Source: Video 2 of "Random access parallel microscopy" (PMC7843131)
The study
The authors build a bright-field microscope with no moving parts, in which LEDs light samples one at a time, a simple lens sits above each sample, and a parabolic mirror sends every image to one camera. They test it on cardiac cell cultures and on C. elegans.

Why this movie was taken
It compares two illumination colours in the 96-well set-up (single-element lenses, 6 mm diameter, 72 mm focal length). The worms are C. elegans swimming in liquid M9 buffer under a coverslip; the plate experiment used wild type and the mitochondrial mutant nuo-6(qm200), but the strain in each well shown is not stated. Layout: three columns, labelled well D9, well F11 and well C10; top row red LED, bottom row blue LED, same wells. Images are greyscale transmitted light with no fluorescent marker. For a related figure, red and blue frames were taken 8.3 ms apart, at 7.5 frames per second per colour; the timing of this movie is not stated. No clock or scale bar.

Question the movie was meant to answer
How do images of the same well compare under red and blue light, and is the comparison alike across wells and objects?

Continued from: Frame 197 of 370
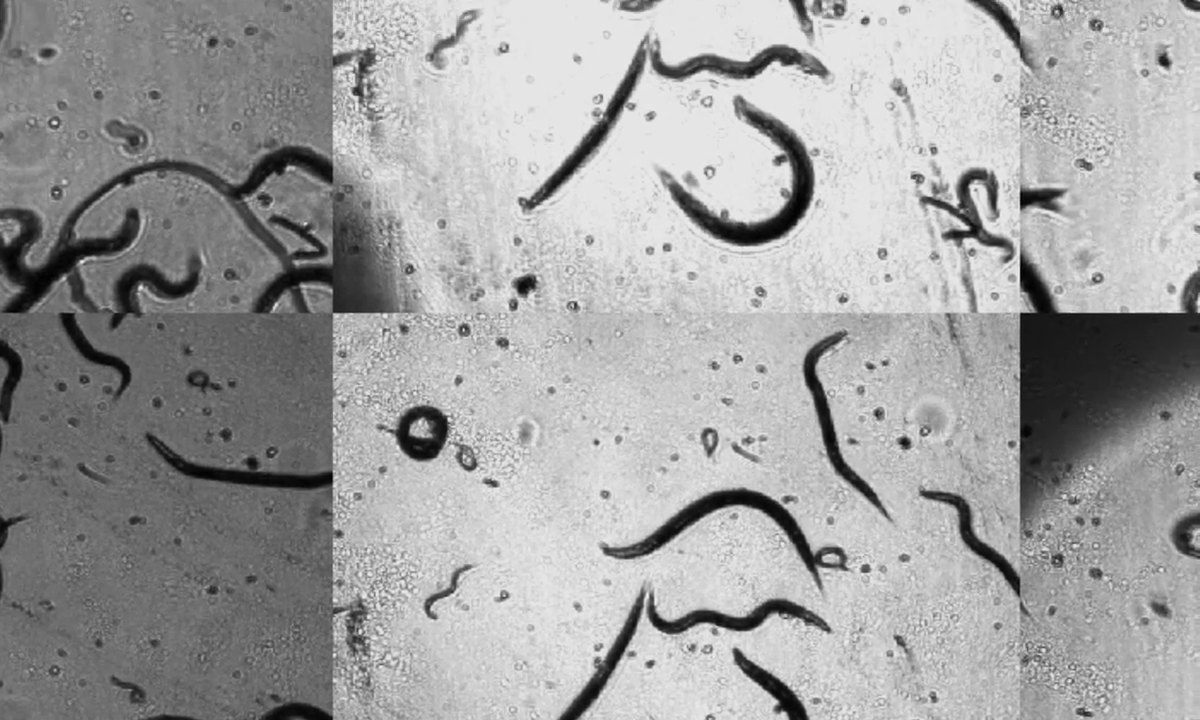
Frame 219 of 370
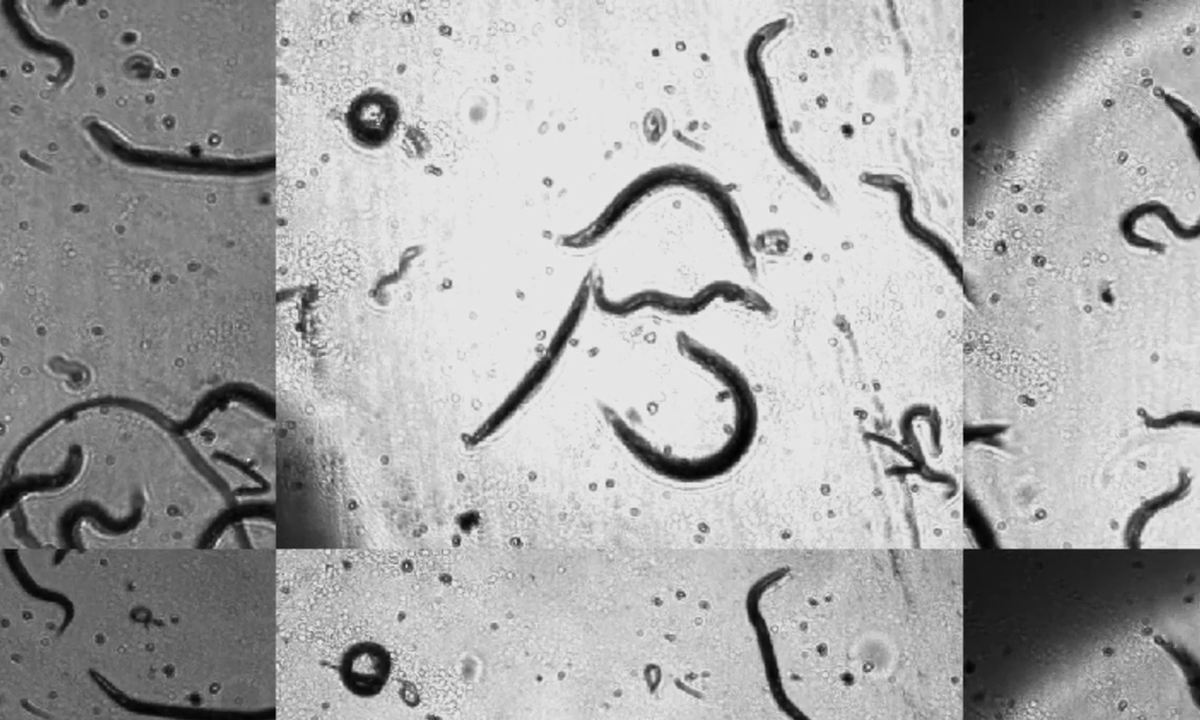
None of the worms changes posture: the F11 adults keep their U and arch, and the angular worm and slender tangle are unchanged. Playback still holds one moment. The slender hooked C10 worm coming back into view has the same hook it kept throughout the swimming stretch, so it was inactive then, for reasons the movie does not give.

The held moment does show which anatomy each colour preserves. In F11, the angular worm ends in a fine taper under blue, probably its tail, but a blunter, greyer tip under red. Both ends of the arched adult also look pale under red, so paleness alone is weaker evidence for a pharynx than I implied; the head-tail reading rests mainly on the taper under blue.

The small looped bodies, probably larvae, have open centres under blue but fill in to ovals under red, and the tip projecting from the F11 coil is hard to find. Since the bodies have not moved, this is optical, probably defocus. It could make a coiled larva resemble an egg or debris, while the adults' overall bends remain readable.

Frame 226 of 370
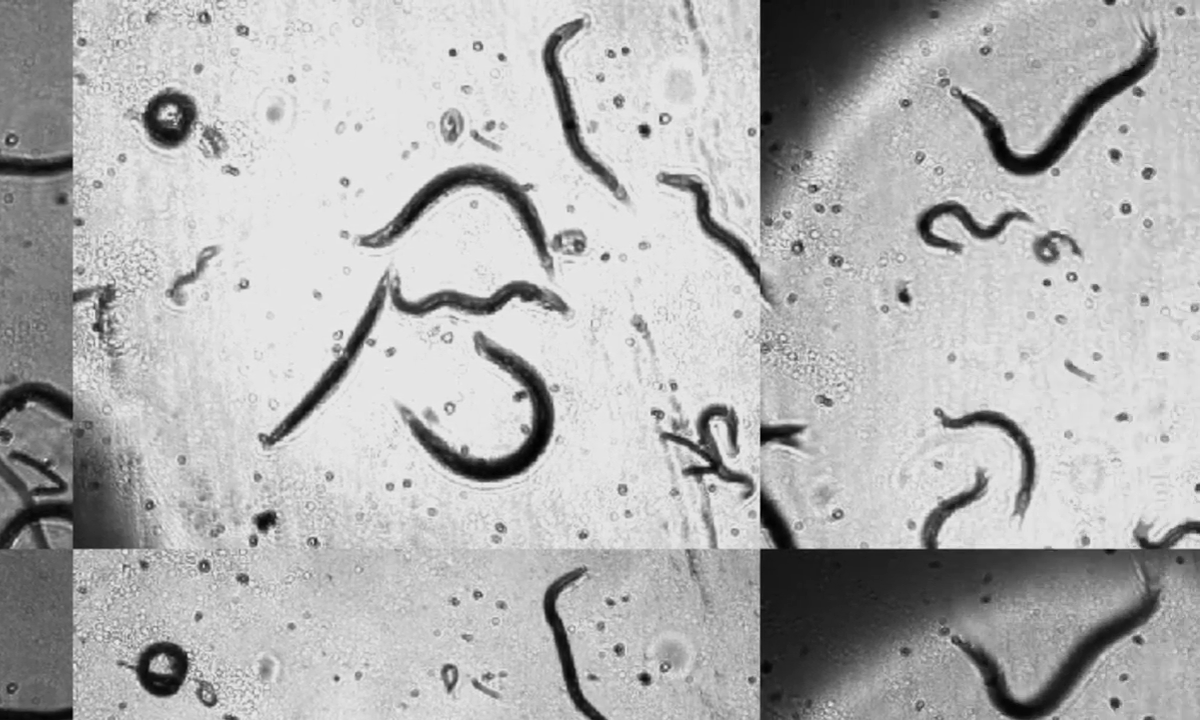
None of the worms changes posture, so playback still holds one phase of the body-wall muscle waves: the F11 adults keep their U and arch while more of C10 comes into view. The hooked C10 worm is a slender animal with a tight bend at one end running into a shallower wave, the shape it kept while other worms in that well moved. The small coiled body beside it is probably the compact larva that unfolded into a wave earlier. The larva can therefore bend both ways and its loop is a caught phase, whereas the hook looks like a held posture.

The V-shaped adult keeps the bend it held while other C10 worms moved, so its inactivity rests on that earlier stretch. Its trunk is sharply bounded under red but broader and softer under blue, opposite to the pattern in D9 and F11. Even under red, its upper tip and the ends of the C-shaped worm below look frayed. Defocus or off-axis aberration is likelier than damaged cuticle, and would make thin heads and tails hard to identify before it hid the trunk's bend.

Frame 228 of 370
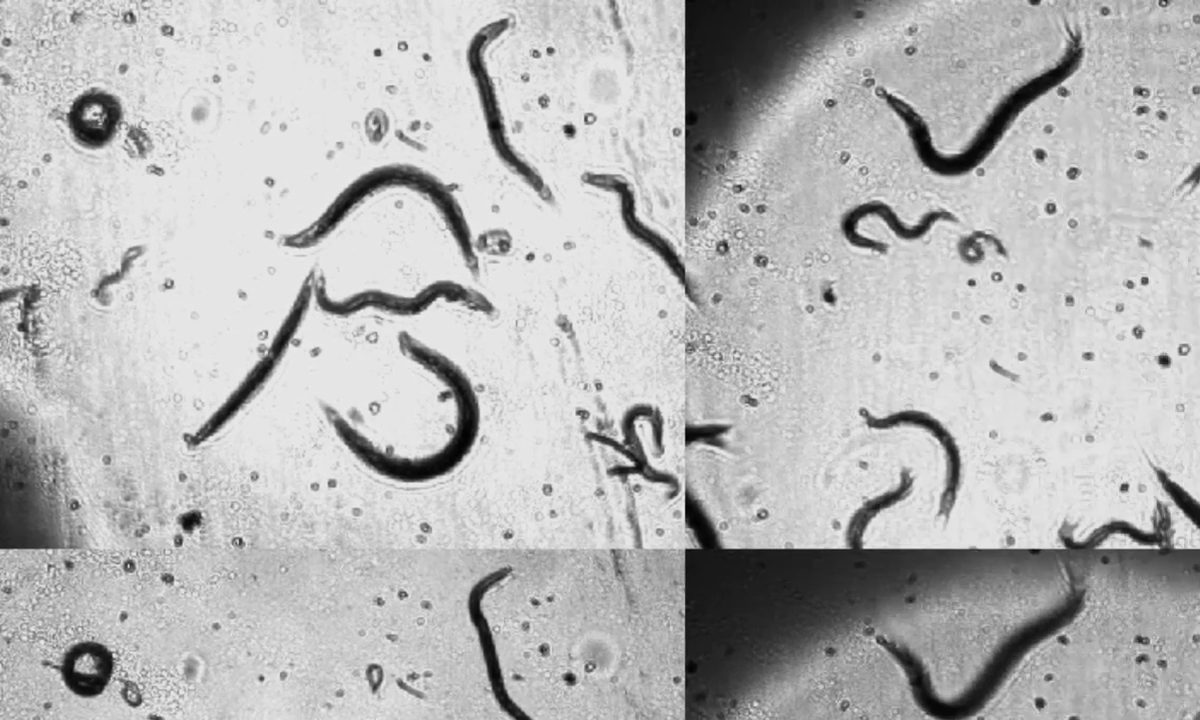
None of the worms changes posture. Both F11 adults keep their U and arch, the hooked C10 worm and its coiled neighbour are unchanged, and only the field of view moves. Playback therefore still holds one phase of the swimmers' body-wall muscle waves, and says nothing new about which animals are active.

More of C10 comes into view under red, including a wavy worm low in the well and part of a straighter one beside it. Ragged, brush-like tips recur on the wavy worm, the V-shaped adult and the C-shaped worm, whereas F11 worms under the same colour mostly end in smooth tapers. Damage to the cuticle of several separate animals, confined to their tips, would be an odd coincidence. This modestly strengthens the case for aberration or defocus in that well. The trunks still report each animal's bend, but the tips are poor guides to head and tail there.

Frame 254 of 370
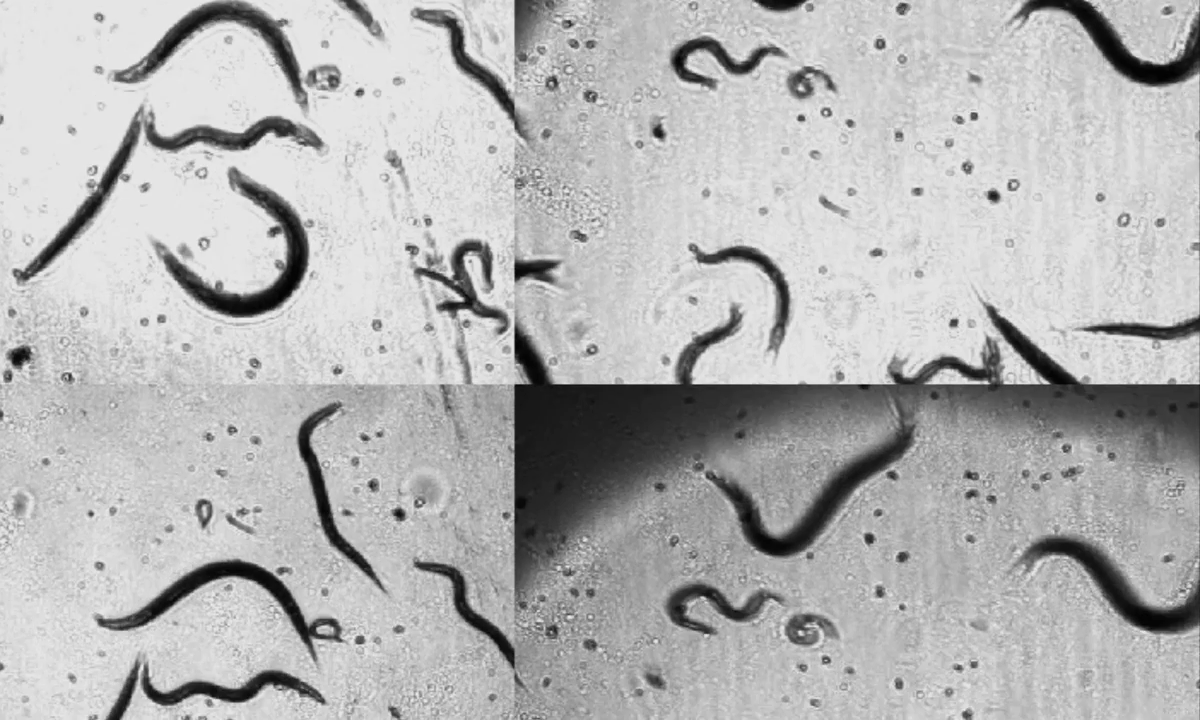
None of the worms changes posture. The F11 adults keep their U and arch and the hooked C10 worm keeps its bend, so playback still holds one phase of the body-wall muscle waves. The thick C10 adult at the edge of the field comes back into view with a deep trough running into an opposite curve. Opposite sides are therefore bent at different points along its body. It turned its tip at the start of the swimming stretch and then kept this shape for as long as it stayed in view, so it had moved but was not beating like the F11 adults.

The hooked worm and its coiled larva can now be compared under both colours. Under blue the hooked worm keeps its bends but looks thicker and softer, while the larva spreads into a haloed spiral and loses the clear loop and free tip seen under red. Small bodies thus lose detail first in C10 too, but under the opposite colour from F11, which supports focus height differing between wells.

The thick animal's tip looks brushy under both colours, so colour-dependent defocus alone probably cannot explain the frayed tips; off-axis aberration now seems likelier.

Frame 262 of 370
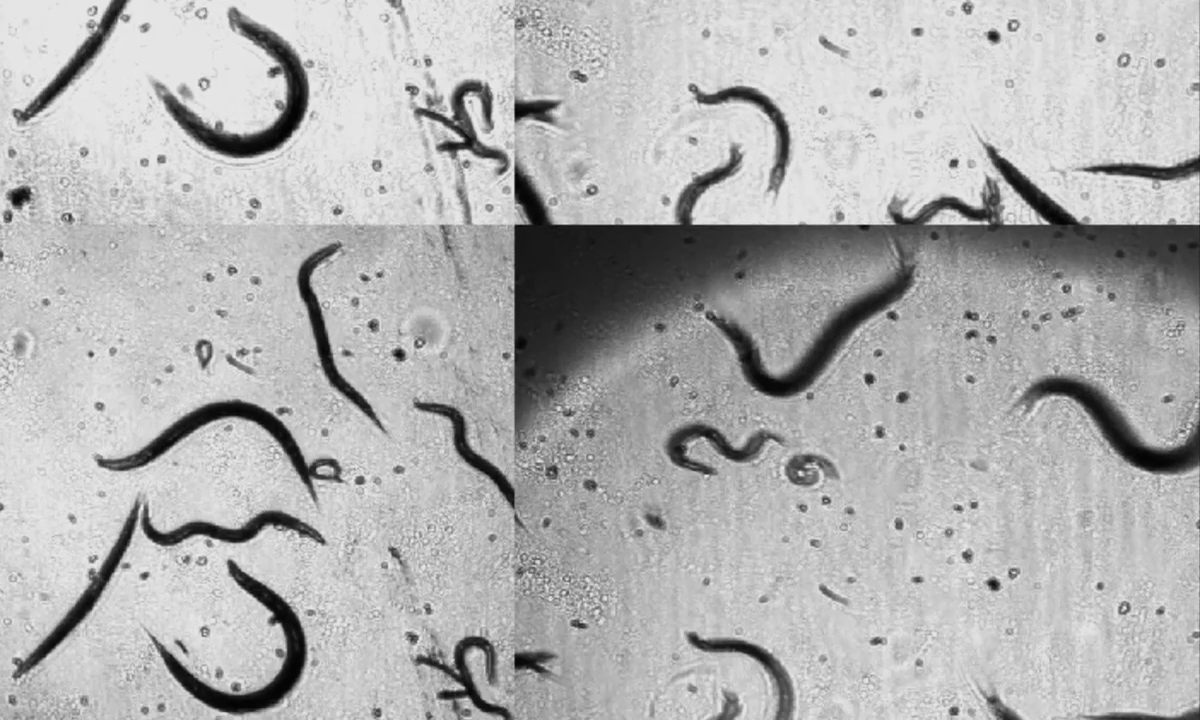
None of the worms changes posture. The F11 adults keep their U and arch, and the hooked C10 worm, its coiled larva and the V-shaped adult are unchanged, so playback still holds one phase of the swimmers' body-wall muscle waves.

The lower F11 adult, the clearest swimmer earlier, can now be compared under both colours. Under blue one end runs out into a fine point and the other stays blunt; under red the pointed end looks paler and stubbier. A hermaphrodite's tail spike lies beyond the gut and is mostly thin epidermis, so it has few light-absorbing granules and would fade early with blur. This is probably the tail, which supports my reading that its bends travelled from head to tail.

In C10, the C-shaped worm's upper tip looks smoother and its trunk softer under blue. Its frayed look therefore does depend on colour, so I leaned too far toward a colour-independent aberration; defocus probably contributes.

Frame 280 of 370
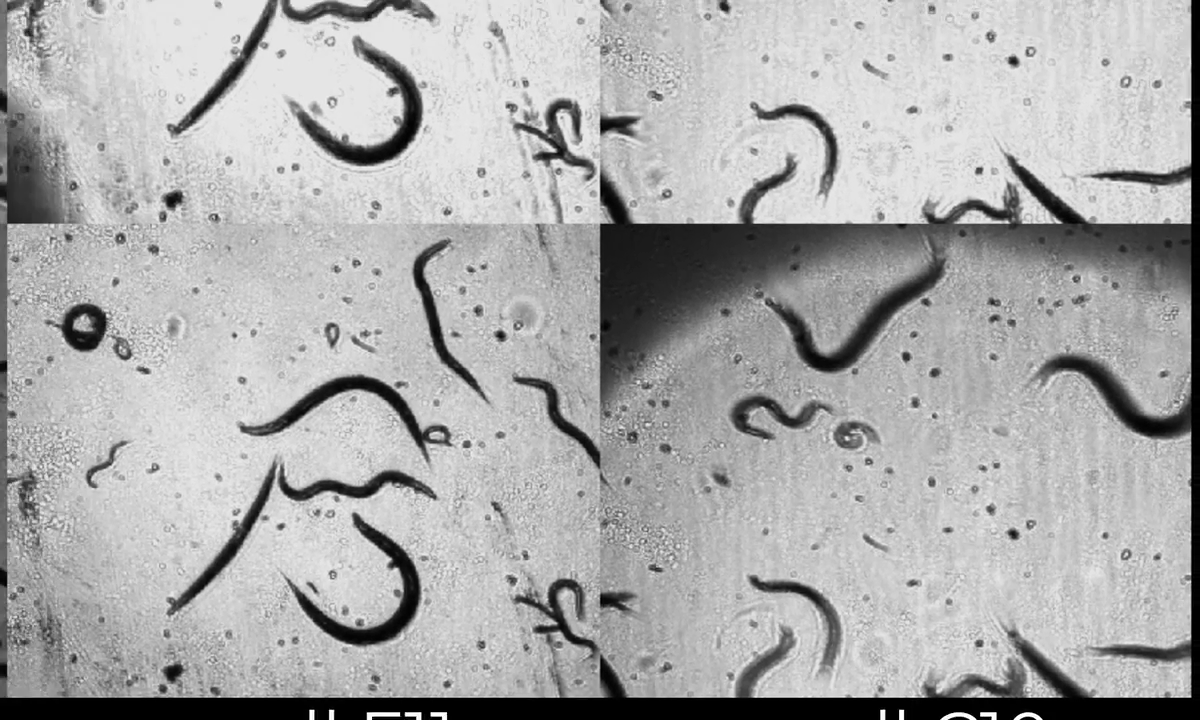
None of the worms changes posture. The F11 adults keep their U and arch, the hooked C10 worm keeps its bend and its larva stays coiled, so playback still holds one phase of the swimmers' body-wall muscle waves while the view widens.

The tightly coiled F11 worm returns to view under blue, with a short thin projection on one side and a small looped larva beside it. Its unchanged coil is not new evidence of lasting one-sided contraction, because the swimmers are frozen too. That inference rests on its slow, steady tightening earlier, which never reversed while playback ran. The looped larva is the one that had been caught in the coil and worked free, so it can bend on its own.

In C10, the shorter curved worm beside the C-shaped one keeps a brushy tip under both colours, although its neighbour's upper tip is smoother under blue. Colour-dependent defocus therefore probably explains only part of the fraying; aberration, or material stuck to individual worms, could add to it.

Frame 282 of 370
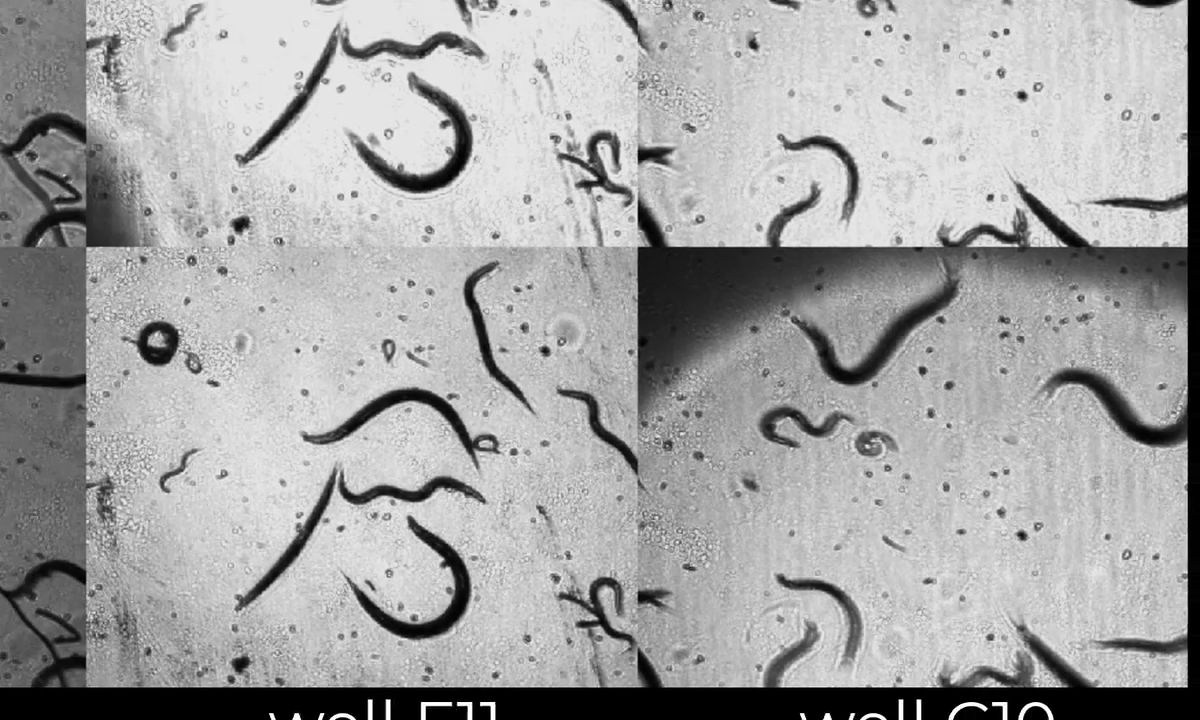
None of the worms changes posture: the F11 adults keep their U and arch, and the hooked C10 worm, its coiled larva and the V-shaped adult are unchanged as the view widens. Playback still holds one phase of the swimmers' body-wall muscle waves, so this interval adds nothing on which animals are active.

The slender F11 tangle, seen under both colours, refines my view that defocus hides small animals first. Its loop and projecting ends stay readable under red, whereas the small wavy larva in the same well is smeared under red and thin under blue. The tangled bodies are somewhat thicker, which may be enough to explain this, but they may also lie at a different height in the buffer. Body size and depth could therefore both decide whose bends can be measured. A D9 tangle returning to view again has thinner, darker bodies under blue, in line with the earlier D9 pattern.

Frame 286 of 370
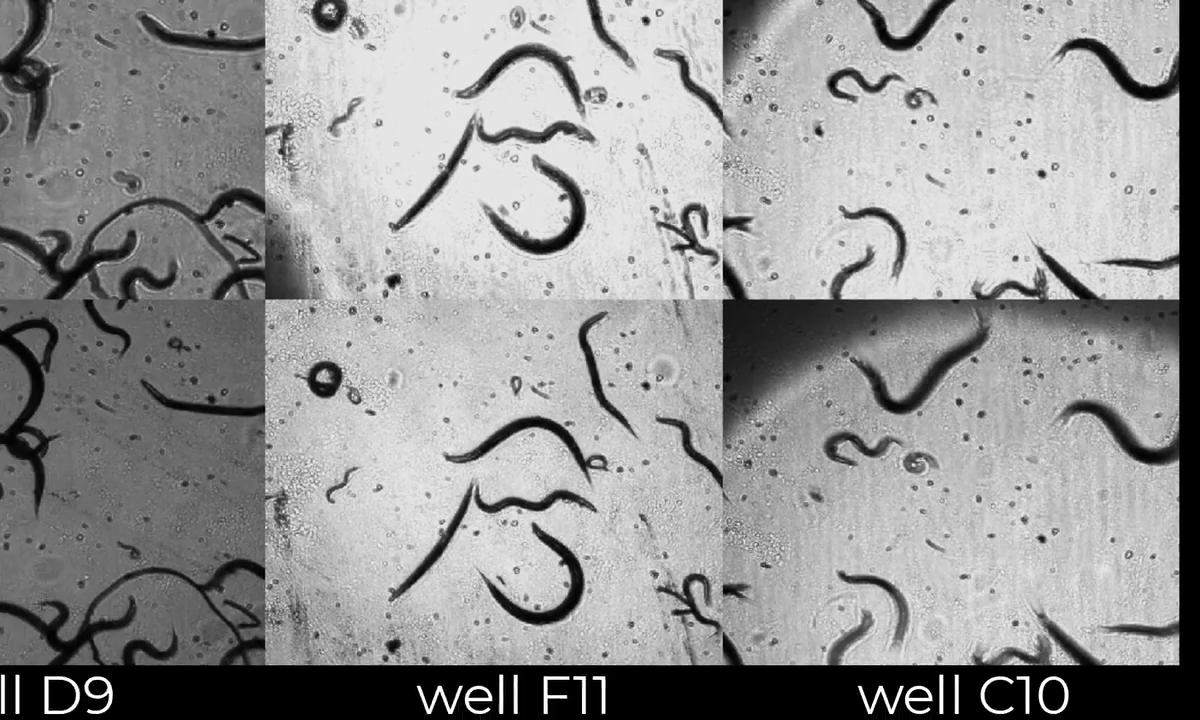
None of the worms changes posture. The F11 adults keep their U and arch, the hooked C10 worm keeps its bend and its larva stays coiled, so playback still holds one phase of the body-wall muscle waves as the view widens to take D9 back in.

The long, slender arched body in the D9 tangle adds something about anatomy. Under red it looks like a pale-cored tube with darker edges, which could be mistaken for clear tissue inside a dense body wall. Under blue the same body is a thin, dark line. A worm's internal structure cannot differ between the rows, so the pale core is probably a defocus effect, and apparent transparency here is a poor guide to gut contents or age.

With the three wells side by side, blue gives cleaner bodies in D9 and most of F11, and red does so in C10. The bends themselves agree under both colours, so posture is the more dependable readout of muscle activity.

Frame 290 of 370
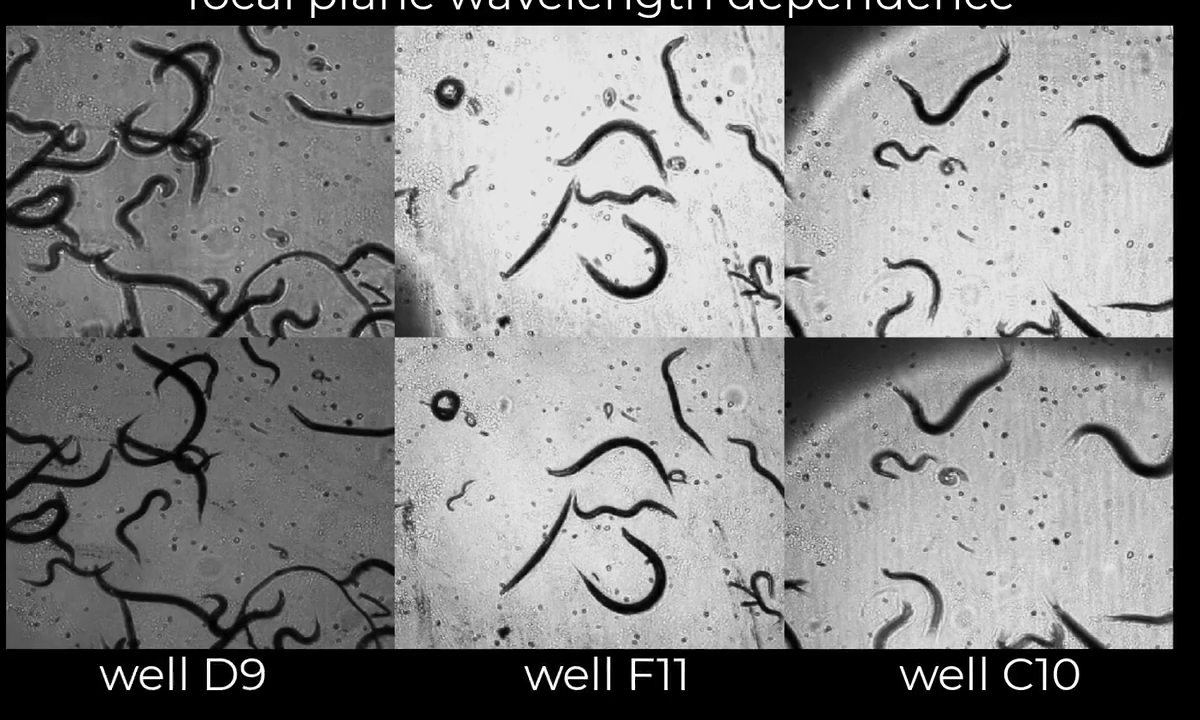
None of the worms changes posture. The central D9 adult is still in the broad C it formed just before the pause, and the F11 adults keep their U and arch, so playback still holds one phase of the body-wall muscle waves. The movie's own title, on show since the opening frames and now coming back into view, reads "focal plane wavelength dependence". It states the authors' reading, that differences between rows are differences of focus and not of the animals, though a title is not itself evidence.

With D9 back in view, its worms prove far more crowded than those in F11 or C10, crossing and looping over one another. A worm pressed against neighbours may bend less than its muscles could drive it in free buffer, so low activity in such a tangle would be weak evidence of poor muscle or mitochondrial function. Crossings also make it hard to assign a bend to one animal. Under red, the haloed outlines of the central D9 group merge where they overlap, whereas under blue its thinner bodies are easier to follow through the crossings.

